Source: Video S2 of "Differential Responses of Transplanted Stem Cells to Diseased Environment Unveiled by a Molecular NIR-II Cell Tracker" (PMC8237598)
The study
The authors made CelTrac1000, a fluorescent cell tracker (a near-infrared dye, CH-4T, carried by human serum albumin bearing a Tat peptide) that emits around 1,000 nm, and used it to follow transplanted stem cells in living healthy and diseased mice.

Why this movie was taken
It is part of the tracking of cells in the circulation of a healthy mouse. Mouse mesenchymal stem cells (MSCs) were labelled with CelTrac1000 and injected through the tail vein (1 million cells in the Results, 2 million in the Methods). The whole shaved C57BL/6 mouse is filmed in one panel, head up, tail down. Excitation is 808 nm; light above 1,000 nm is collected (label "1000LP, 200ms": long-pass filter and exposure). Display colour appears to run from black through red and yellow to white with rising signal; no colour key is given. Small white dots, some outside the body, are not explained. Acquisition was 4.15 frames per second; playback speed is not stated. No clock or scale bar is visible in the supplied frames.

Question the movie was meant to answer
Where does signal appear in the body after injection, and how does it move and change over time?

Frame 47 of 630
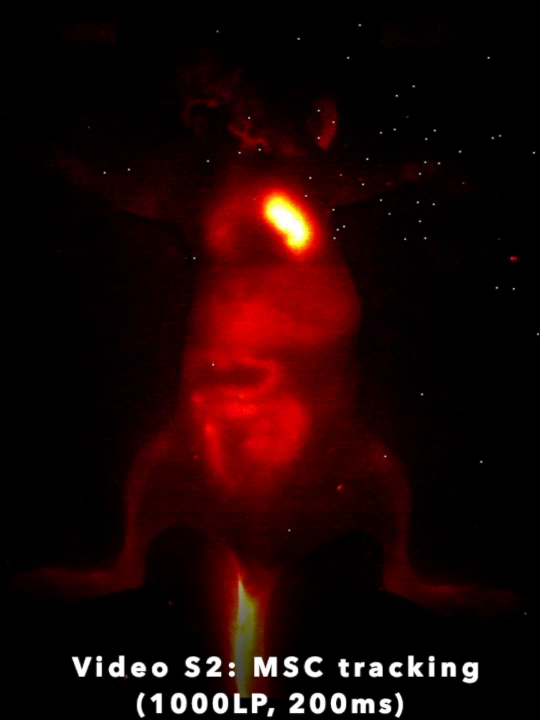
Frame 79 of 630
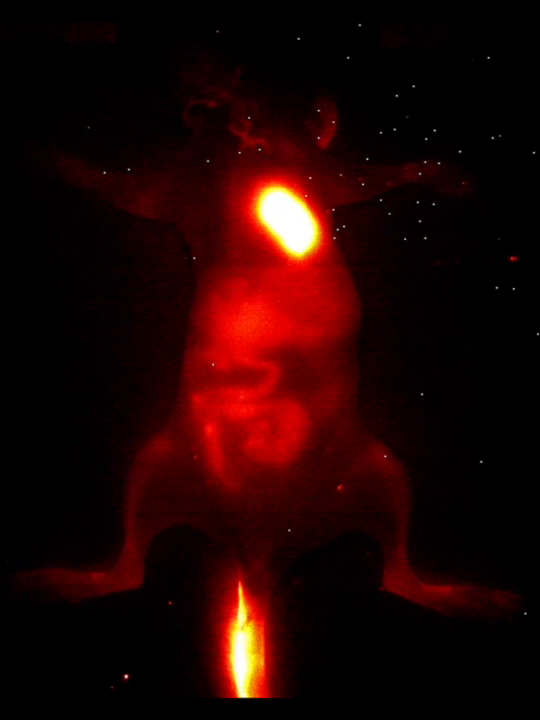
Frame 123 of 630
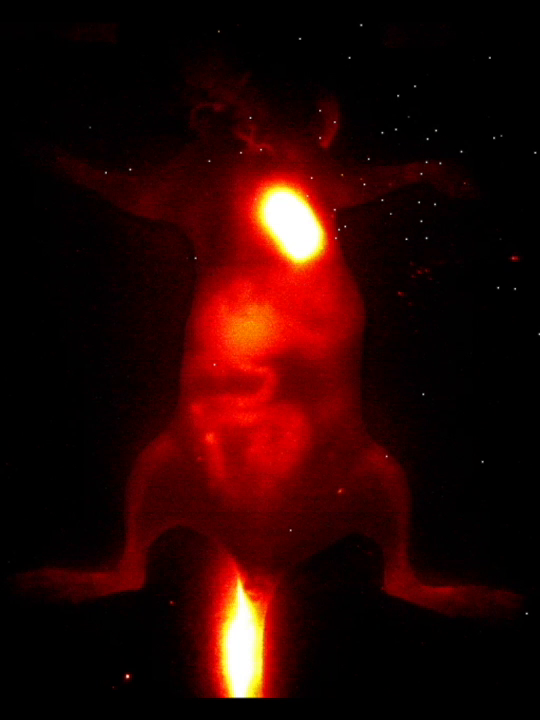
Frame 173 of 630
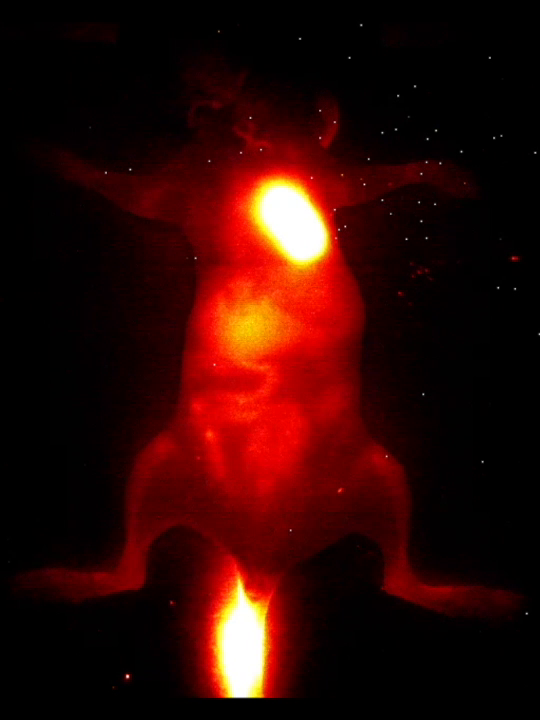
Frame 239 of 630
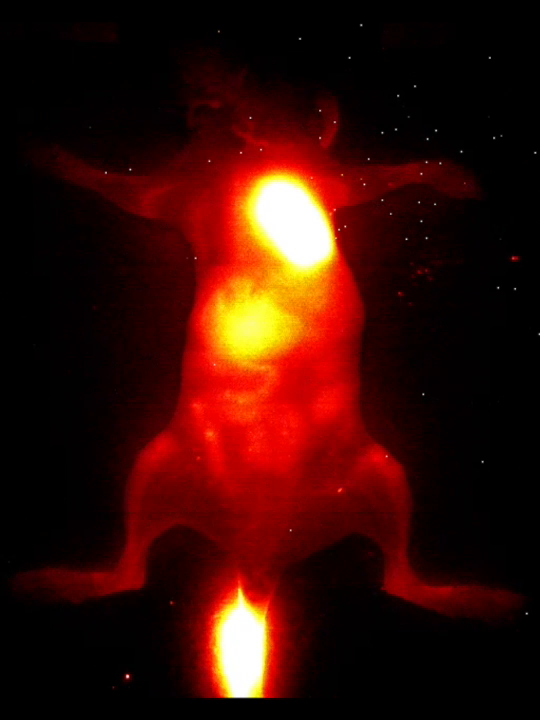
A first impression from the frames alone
Successive pulses shift from the mouse's left chest to its right, as if early emboli divert later flow. Seen: the first arrival lights two arcs, but only the left becomes a persistent saturated patch. Pulses up to about 213 enlarge that patch with little retained on the right. The pulse beginning near 367 brightens the right chest partly and transiently. The pulse beginning at 513 forms a distinct rounded mass on the right by 539, and much of it remains at 629. Known: large cultured MSCs obstruct lung capillaries, and pulmonary blood redistributes away from obstructed beds. Inference: the early cells may have raised resistance on one side, so later cells were steered to the other lung. This would make lung distribution depend on dose history. Saturation, scattered light and heart filling are serious alternatives.

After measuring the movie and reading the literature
Last injection surge lights the mouse's right chest
In one mouse, labelled stem cells collected mainly in the left lung until the last and largest injection surge also lit the right side of the chest, and the film cannot tell whether surge size, surge order or something else caused this.

The test this idea needs cannot be run here: equal pulses, unsaturated light and several mice. What follows rests on one mouse and one large late event.

Cells injected into a tail vein mostly stop in the lungs. At first arrival (frame 43) the two sides of this mouse's chest are nearly equal, but within four frames the left is far brighter (669 v 127) and becomes a saturated patch, labelled left lung by the authors (Fig 3b). The right arc fades.

Much of the later slow rise on the right follows light spilling from the left. Beyond that, brief right signals appear after the first pulse, at 183-189 and near 365, and largely clear. After the surge entering the pelvis at 513, a distinct right mass forms by 531 (right signal 234 to 528), without body movement. By the halo model about half of its gain is kept at the end; by raw signal more is kept. The mass may be lung, heart or blood pool.

Were later cells diverted by earlier emboli? The film cannot tell. The last surge is also the largest (pelvic integral 3310; first 2679; near 365 1380). The three largest of 14 pulse windows all lit the right, including the first, when no earlier cells were there. The left patch also grew after the last surge (2396 to 3966 saturated pixels), though rising blood signal and glare contribute. These points favour surge strength over diversion.

Several measurements go the other way. Frames 183-189, after a small pulse, show as much right signal as the pulse near 365; the pulse at 157, almost as tall, shows less. By rough hand-scaling across the filter change, the last surge is about 2.5 times the first, yet its right gain is 5-7 times larger, while left-halo gain is similar. A threshold effect or an effect of order could do this. The halo model's baseline also shifts before the last pulse.

None of the three other movies films injection. The paper shows both lungs bright in a healthy mouse at five minutes and plots lung as one organ. The nearest known study, Weiss 1979, found that a first pulse of cells did not change whole-lung arrest of the second in tumour-free rats, but reports effects in tumour-bearing animals; it did not look at sides. MSCs lodged in mouse lung let dextran flow past.

Left dominance and the late right mass are seen; their causes are untested. Surge strength is my first choice at about 50%, diversion about 15-17%.

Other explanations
(1) Early emboli raise left resistance and divert later cells: about 17%. For: order; right:left gain appears higher last; right filling outgrows surge size. Against: the first pulse lit the right without earlier emboli; left patch still grew; size and order are confounded in the one large event; dextran flowed around lodged MSCs in another study (PMC7933415). No flow or resistance was measured.
(2) Right heart, great vessels or lung blood pool rather than trapped lung cells: about 18%. For: fast peak and partial decay; centroid x 232-240 v 221-225 for the first right arc, so more central. Against: plateau of the excess from about 585; overlap with the right-lung side; healthy mice show both lungs bright at 5 min. Cannot be separated here.
(3) Glare alone: about 5% for the 513 event. Right rises at 525-529 while the left outer halo stays at 293-294. Glare probably explains much of the earlier slow right rise.
(4) Movement or hidden splice: about 5%. Limb shift about 0 px; the only large jump is at 263, with a smaller abdominal change near 115. A pause in injection edited out before 513 would not be detected.
Remaining about 5%: unlisted causes.

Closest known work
Nearest, opened: PMC2010055 (first 12,000 characters read), Weiss 1979. Two tail-vein pulses of tumour cells in rats: in rats without tumours the first had no effect on arrest or retention of the second; in tumour-bearing rats initial arrest was alike but later loss was slower. It also cites their earlier mouse work in which a first injection markedly increased retention of the second, and vessels without emboli losing flow temporarily. Same: does one pulse change the next. Differs: tumour cells, whole-lung counts, 1 h spacing, no left/right. What is left as new: only a filmed left-versus-right sequence of MSC pulses in one mouse, cause unknown.
PMC7933415 (opened): MSCs lodge in mouse lung arterioles with dextran flowing around them; no sides.
PMC5450329 (opened): beads 1 or 5 days before tumour cells did not change tumour burden; indirect.
PMC8322774 (opened): MSC lung first pass and embolism risk with dose.
PMC3190292: not openable. PMC8461176: search result only, posture affects lung perfusion in pigs.

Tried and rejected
Glare alone (rejected for the 513 event, kept for much of the earlier slow rise); movement (limb registration); a large splice at 513; a simple steady increase with order (the right clears between pulses); a strict link to surge size (frames 183-189 and the pulse at 157 do not fit); direct left:right ratio (left saturated); other movies (no injection filmed); literature searches for left/right MSC redistribution and caval streaming (no direct match).

